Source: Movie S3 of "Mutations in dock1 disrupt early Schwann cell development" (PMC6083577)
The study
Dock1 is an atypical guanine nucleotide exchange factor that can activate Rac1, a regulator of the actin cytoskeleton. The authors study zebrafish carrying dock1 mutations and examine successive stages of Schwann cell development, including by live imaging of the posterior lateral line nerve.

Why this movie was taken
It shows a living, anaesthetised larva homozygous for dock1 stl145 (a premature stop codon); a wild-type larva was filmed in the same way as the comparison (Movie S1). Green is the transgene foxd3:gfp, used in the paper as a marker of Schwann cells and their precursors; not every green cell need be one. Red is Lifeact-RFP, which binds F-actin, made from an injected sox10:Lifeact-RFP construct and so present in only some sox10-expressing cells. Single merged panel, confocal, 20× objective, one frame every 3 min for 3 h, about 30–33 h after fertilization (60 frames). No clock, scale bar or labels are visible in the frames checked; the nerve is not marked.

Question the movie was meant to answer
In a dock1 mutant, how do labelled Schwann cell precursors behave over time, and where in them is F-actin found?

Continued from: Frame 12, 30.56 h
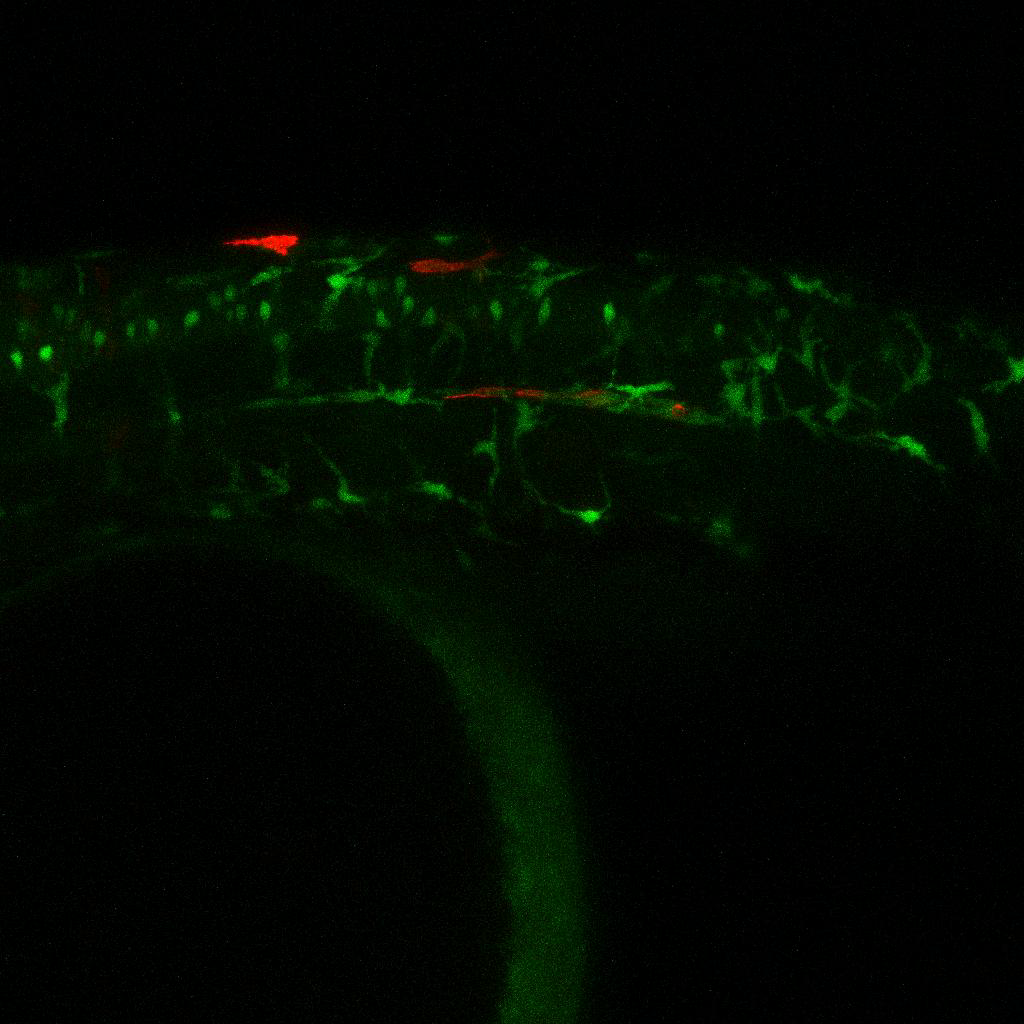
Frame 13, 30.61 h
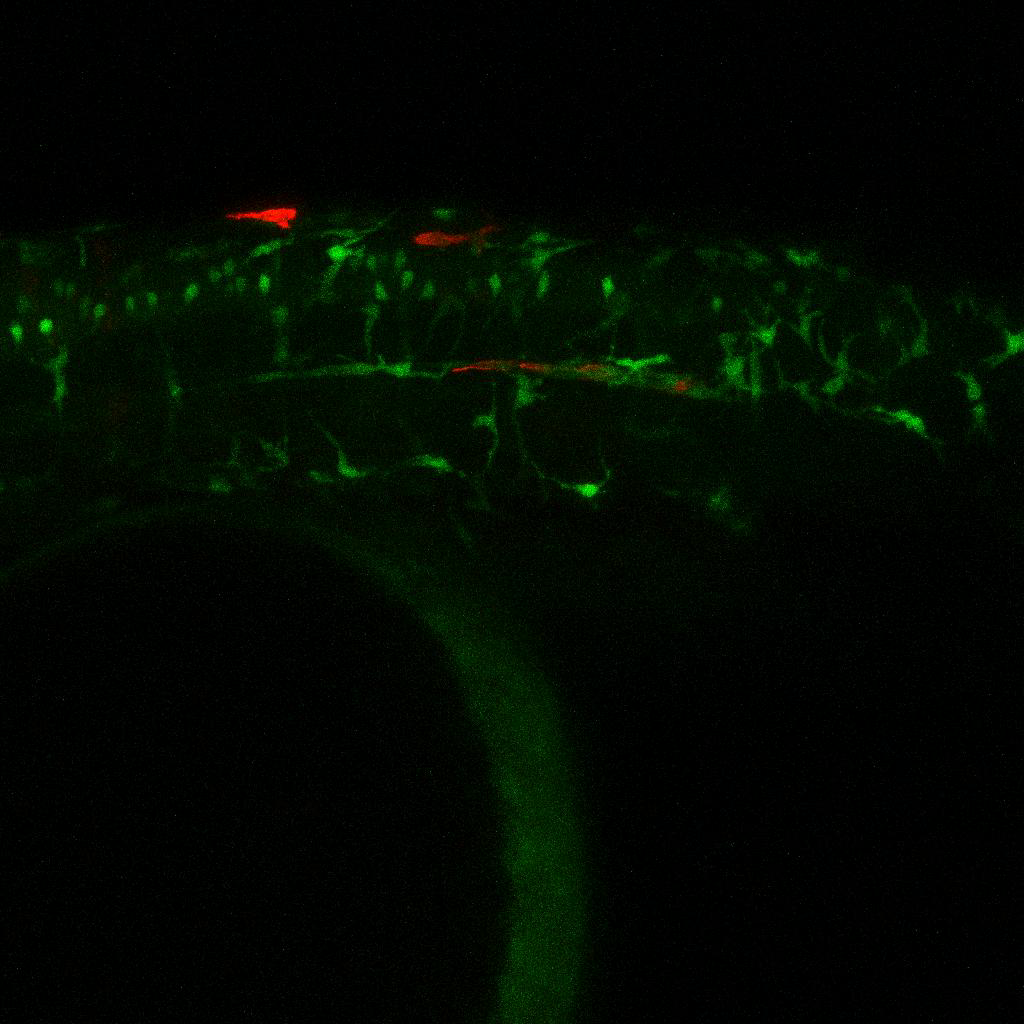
The largest Lifeact stretch continues to draw in its trunkward end. Its F-actin-rich tip moved tailward again relative to the dorsal GFP-positive cells, a third successive step, while the junction between the two compartments shifted less. So the trunkward precursor is shortening from behind, probably by rear retraction, rather than being carried along whole. The GFP-positive process behind it still reaches close to the retreating tip, although that neighbour's body has not advanced.

In the frontmost precursor, the small F-actin ring has filled into a compact patch, with fainter signal spreading tailward. A second short-lived ring suggests repeated cortical remodelling or changing focus, and again argues against rounding for division. The trunkward edges of this cell and the middle cell scarcely moved in this step, a brief pause after steady progress: since 30 h the frontmost cell has gone tailward by several times the width of its present F-actin patch, well past the branching centre of the GFP-positive loop.

Below the nerve, a GFP-positive cell now shows a thin process toward its trunkward neighbour, probably a new protrusion, though a focus change could have revealed it.

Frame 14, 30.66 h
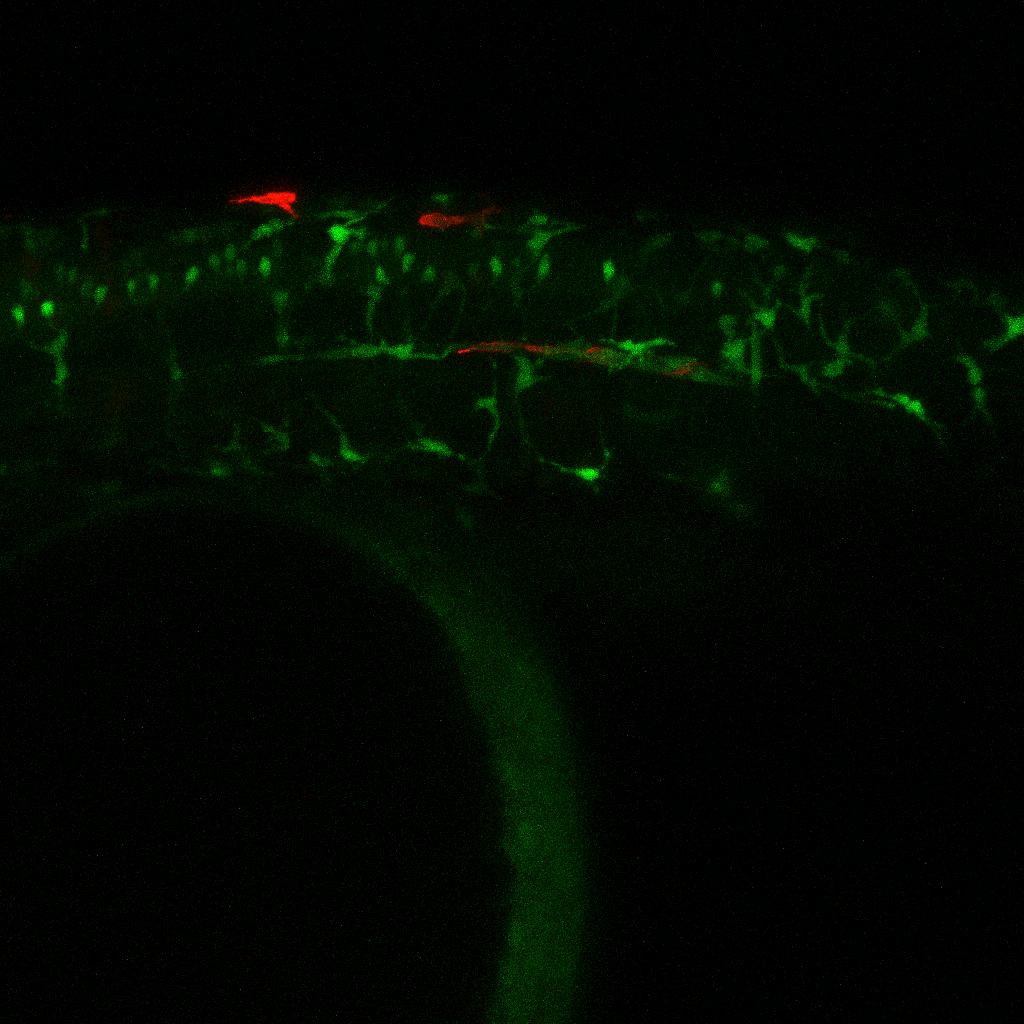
The frontmost Lifeact-positive precursor is stretching back out along the nerve. Its compact F-actin patch has opened into oblique streaks that reach tailward and also slightly trunkward, past its previous edge. Extension at both ends while the rear stands still fits a relaxing phase of a contract-and-relax cycle, though a focus change could contribute because the larva shifted again. This is a pause within migration rather than a reversal, because the cell keeps the ground it has gained relative to the dorsal cells.

The largest stretch is more consistent: its trunkward tip drew tailward for a fourth step relative to the dorsal GFP-positive cells, and its streaks now run more continuously across the junction. The thin process of its GFP-positive trunkward neighbour still reaches close to the tip, perhaps following it. In the middle cell, F-actin gathered into a smaller bright spot.

The GFP-positive loop has regained a trunkward branch, so protrusion continues off the moving cells too. Ahead of the frontmost precursor, GFP signal now reaches toward the vertical GFP-positive cell, farther tailward than at 30 h.

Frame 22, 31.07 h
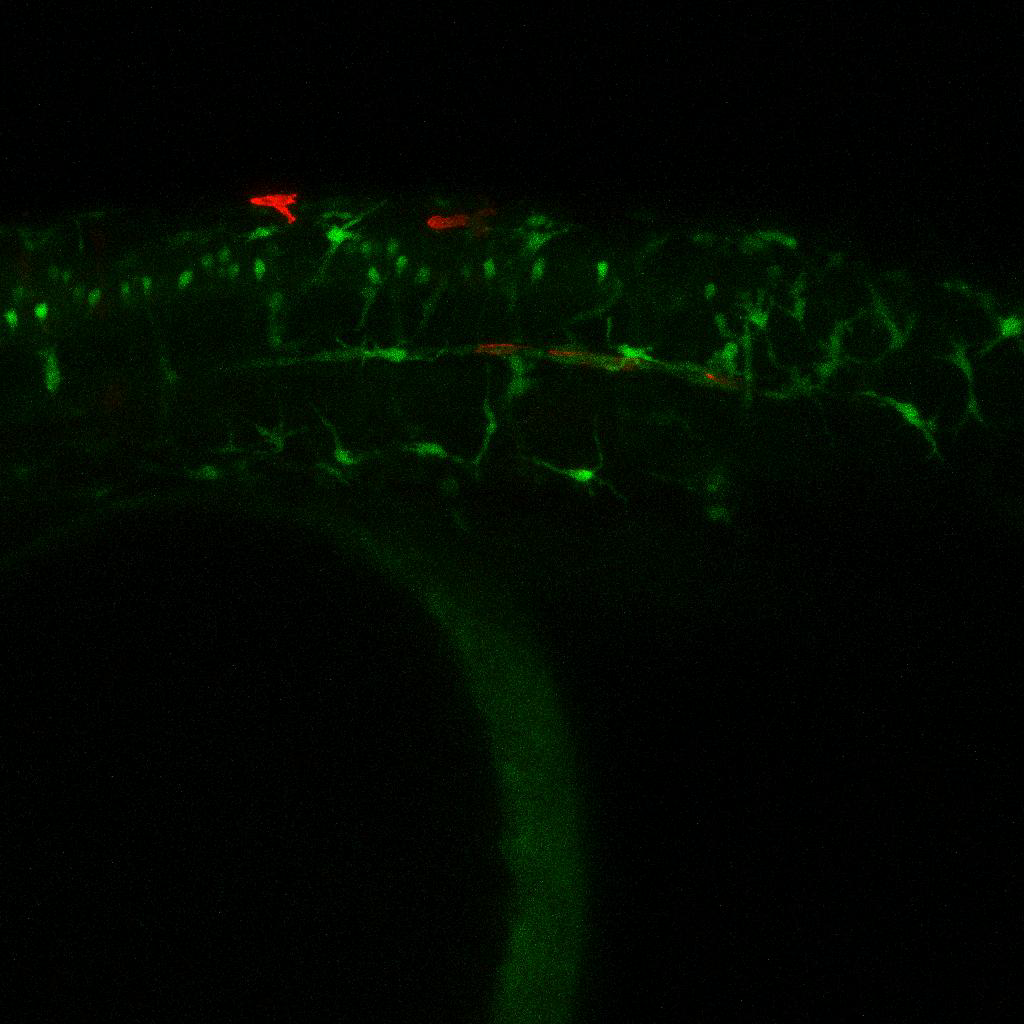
The frontmost Lifeact-positive precursor has moved on tailward along the nerve, a little more slowly than in the first half hour. From about 30.8 h its F-actin gathered into a bright spot that kept advancing relative to the dorsal cells and the nearly stationary GFP-positive loop, and it now lies near the vertical GFP-positive cell. Fainter Lifeact and GFP signal stretches tailward of the spot, so its actin-rich side trails, supporting the contractile-rear idea. This dock1 mutant cell can therefore migrate, and its earlier pause was temporary.

Behind it, the middle cell slid along to reach the GFP-positive body that the loop has condensed into. The largest stretch's trunkward tip drew farther tailward too and, by about 30.92 h, an F-actin-poor gap again separated its two compartments, as the tailward one, bright at its own trunkward end, moved ahead. That supports two cells in tandem.

A thin GFP-positive process now bridges the space beyond the vertical cell, probably part of the frontmost cell's leading process, although a tailward neighbour could have sent it. Without the wild-type comparison, normal speed cannot be judged.

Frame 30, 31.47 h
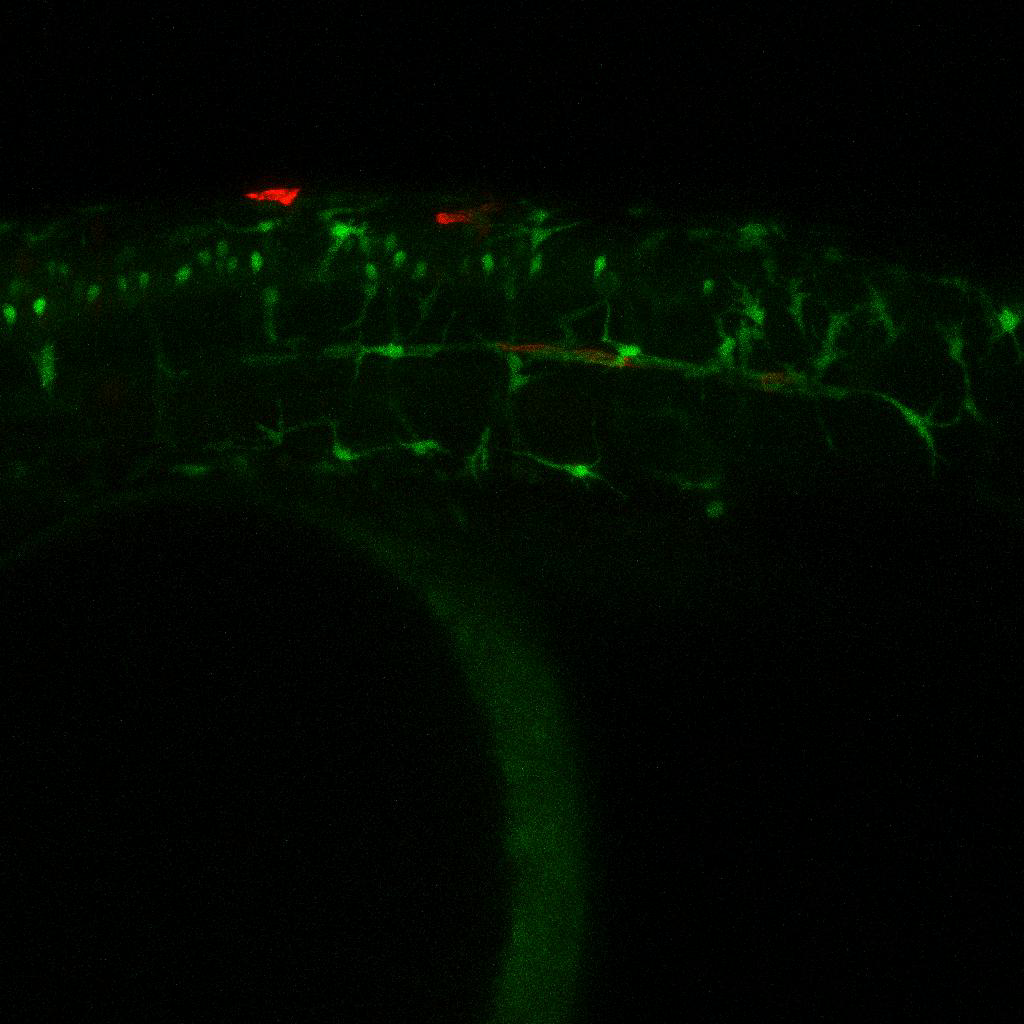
The frontmost precursor keeps migrating tailward, at a fairly steady pace. Its F-actin patch has passed the vertical GFP-positive cell, while the GFP-positive body and dorsal cells stayed almost in place. The bright spot has loosened into a broader, dimmer patch, so a tightly concentrated F-actin rear does not seem essential for movement, though bleaching adds to the dimming. GFP signal beyond it has thickened into a continuous strand nearly reaching the next tailward cell, probably including the leading process, which makes real advance of the chain more likely.

The middle precursor, in contrast, has stalled. Its F-actin focus reached the stationary GFP-positive body by about 31.1 h and has stayed beside it for the last 20 min, even slipping slightly back, as if held by the neighbour or turning its actin over in place.

Both compartments of the largest stretch kept advancing and are closing up behind it. The gap between them has narrowed into one thin streak, probably because the trunkward cell's leading part has caught up with its neighbour; contact can change without the two being one cell.

Ventrally, a GFP-positive cell withdrew its long process from near the nerve and became short and branched, probably another crest derivative.

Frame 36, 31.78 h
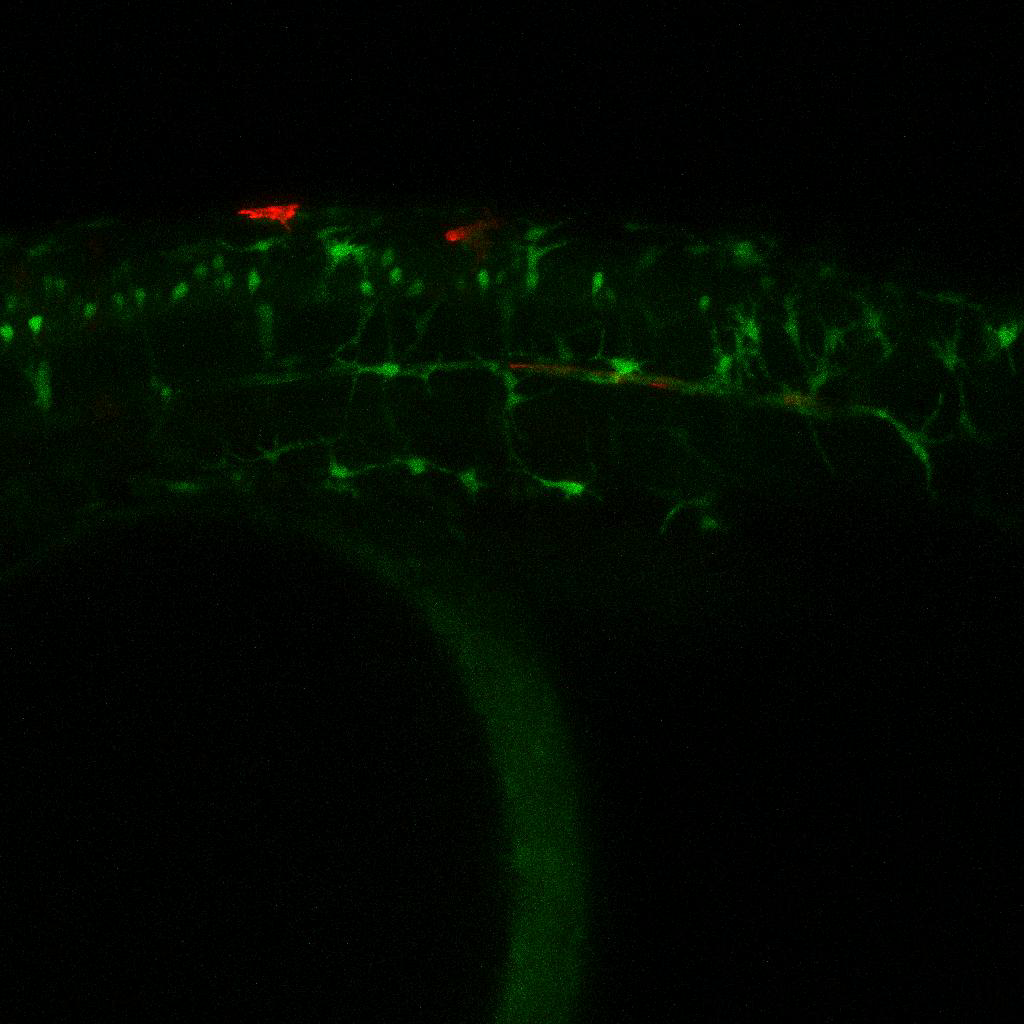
The middle Lifeact-positive precursor has broken its stall and is migrating again. Its F-actin gathered into a bright spot beside the GFP-positive body by about 31.58 h, slipped past that body by 31.63 h, and is now well beyond it as a fainter streak, while the GFP-positive body hardly moved. Dim Lifeact signal and GFP extend tailward of the streak, so the brightest F-actin again lies toward the trailing side, as it did in the frontmost cell. This fits rear contraction drawing the cell past its neighbour, although myosin is not labelled; in cultured Schwann cells, active myosin II was instead stronger in the leading process (PMC3522601).

Behind it, the two cells of the largest stretch follow more slowly. They overlap end to end, so the labelled stretch looks longer, and the trunkward one is brightest at its rear tip. The frontmost precursor also kept advancing, while the GFP-positive strand beyond it now joins the next tailward cell. Local migration without functional Dock1 therefore seems possible, perhaps through other Rac activators.

Below the nerve, a GFP-positive cell's process now meets one descending from the nerve, while another cell has extended a curved process.

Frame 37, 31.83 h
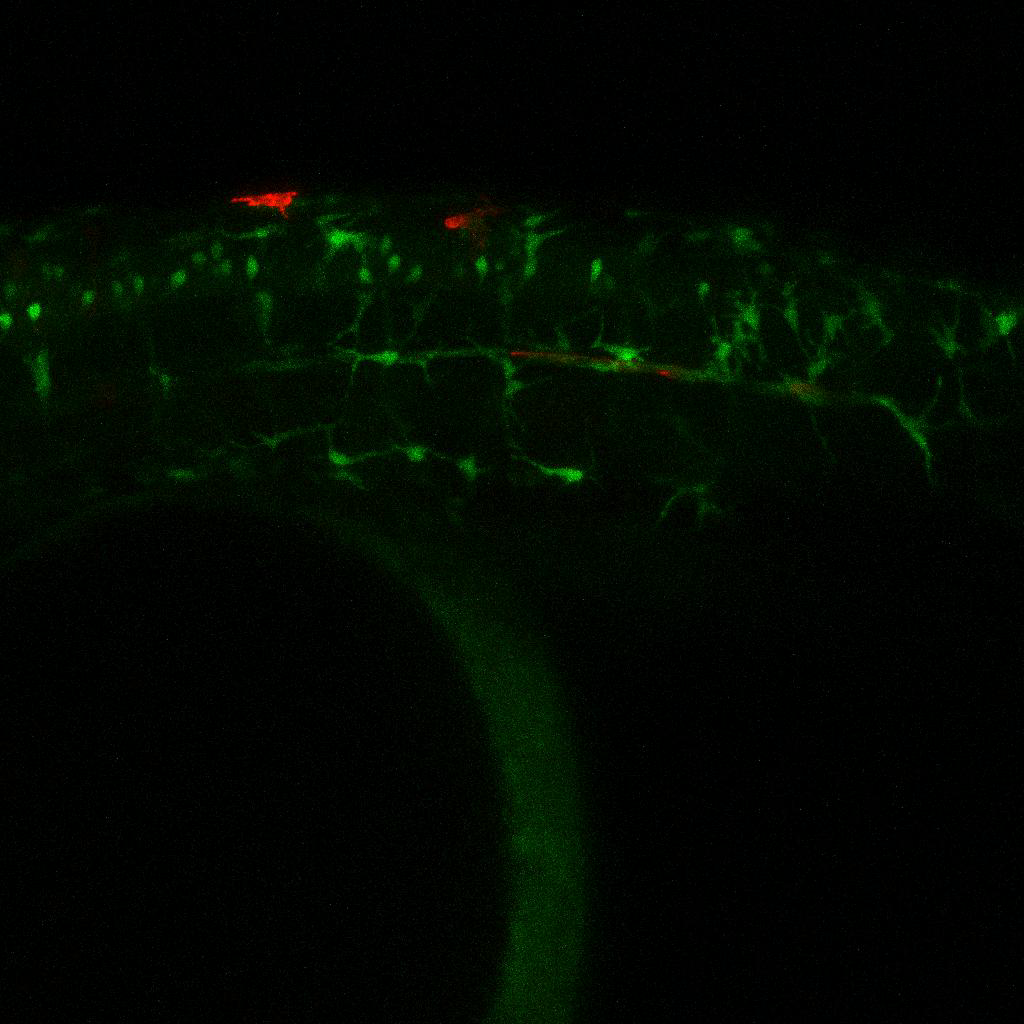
The middle Lifeact-positive precursor keeps moving beyond the GFP-positive body while its F-actin compacts. The streak shortened into a bright spot, mainly because its trunkward edge moved tailward while its tailward edge barely advanced. This is what retraction of an actin-rich rear would look like, with dim Lifeact signal and GFP still reaching ahead of the spot; actin turnover within a slower cell could add to the shift.

The two cells behind hardly moved in this step. The hindmost keeps a bright rear tip, and dim Lifeact signal still links the three trunkward cells, so their borders cannot be drawn exactly. The frontmost precursor's diffuse patch crept slightly tailward again, without a sharply bright rear.

A GFP-positive body beside the nerve now reaches trunkward to a thin branch, perhaps a new process in an otherwise stationary cell. Below, the descending process and the ventral cell no longer look clearly joined, so the contact I described at 31.78 h may be transient or only an overlap; the larva shifted again, and focus could contribute.

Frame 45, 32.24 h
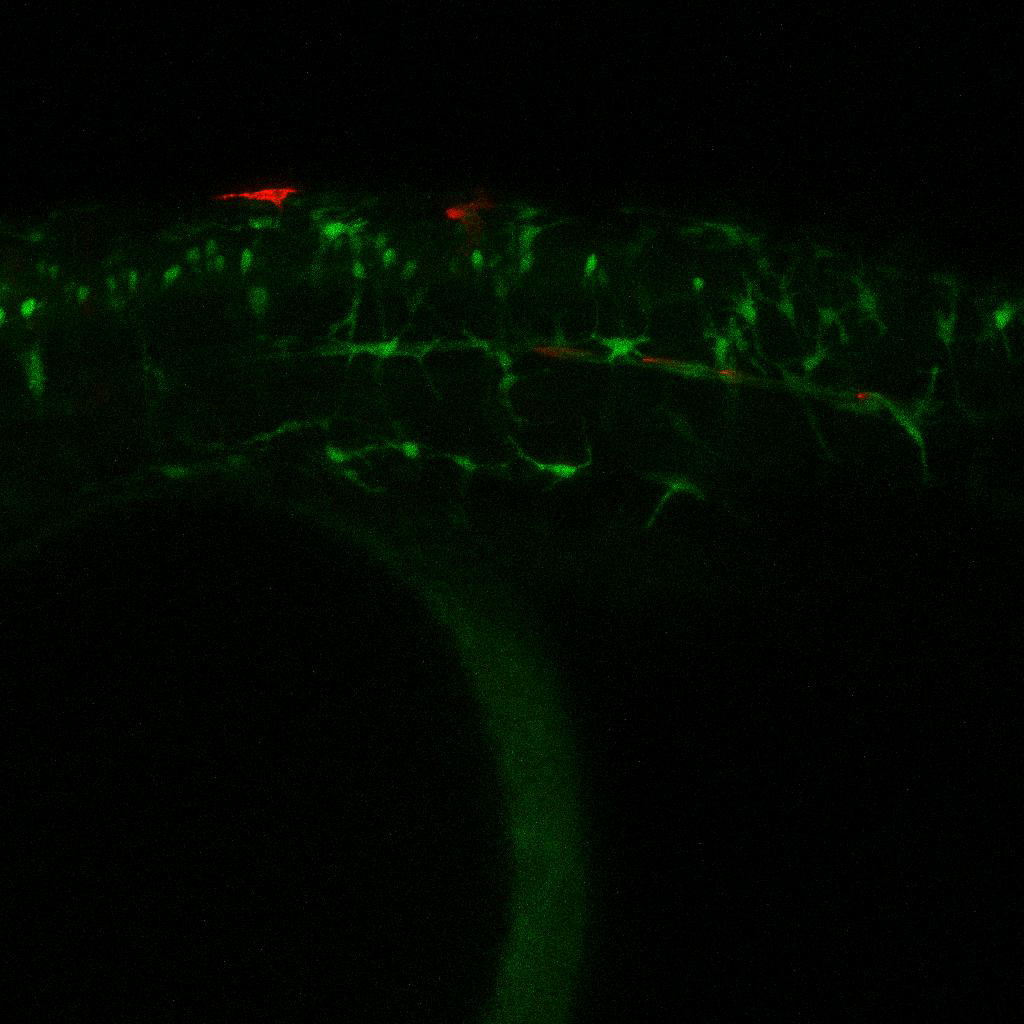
All four Lifeact-positive precursors are now moving tailward in this dock1 mutant, the leading ones faster than in the first 90 min. The frontmost cell's diffuse F-actin gathered into a compact spot by about 31.98 h and kept advancing, reaching the branched GFP-positive cell farther along the nerve, which itself barely moved. A bright focus returns during movement, so it may form and loosen in cycles.

Behind it, the middle precursor's spot broadened, then sharpened well beyond the stationary GFP-positive body. The next focus, from the tailward cell of the largest stretch, appeared at that body, slid past it from about 32.08 h and drew out into a streak, while the broader hindmost cell followed more slowly. Clear gaps between these segments now favour separate cells in tandem. In the three leading cells the brightest F-actin lies at the trunkward end, with Lifeact and GFP signal fading tailward, so a trailing actin focus is shared rather than peculiar to one cell.

Ventrally, one GFP-positive cell raised a curved process toward the nerve, and another traded several branches for one long process, so protrusive remodelling also continues off the nerve.

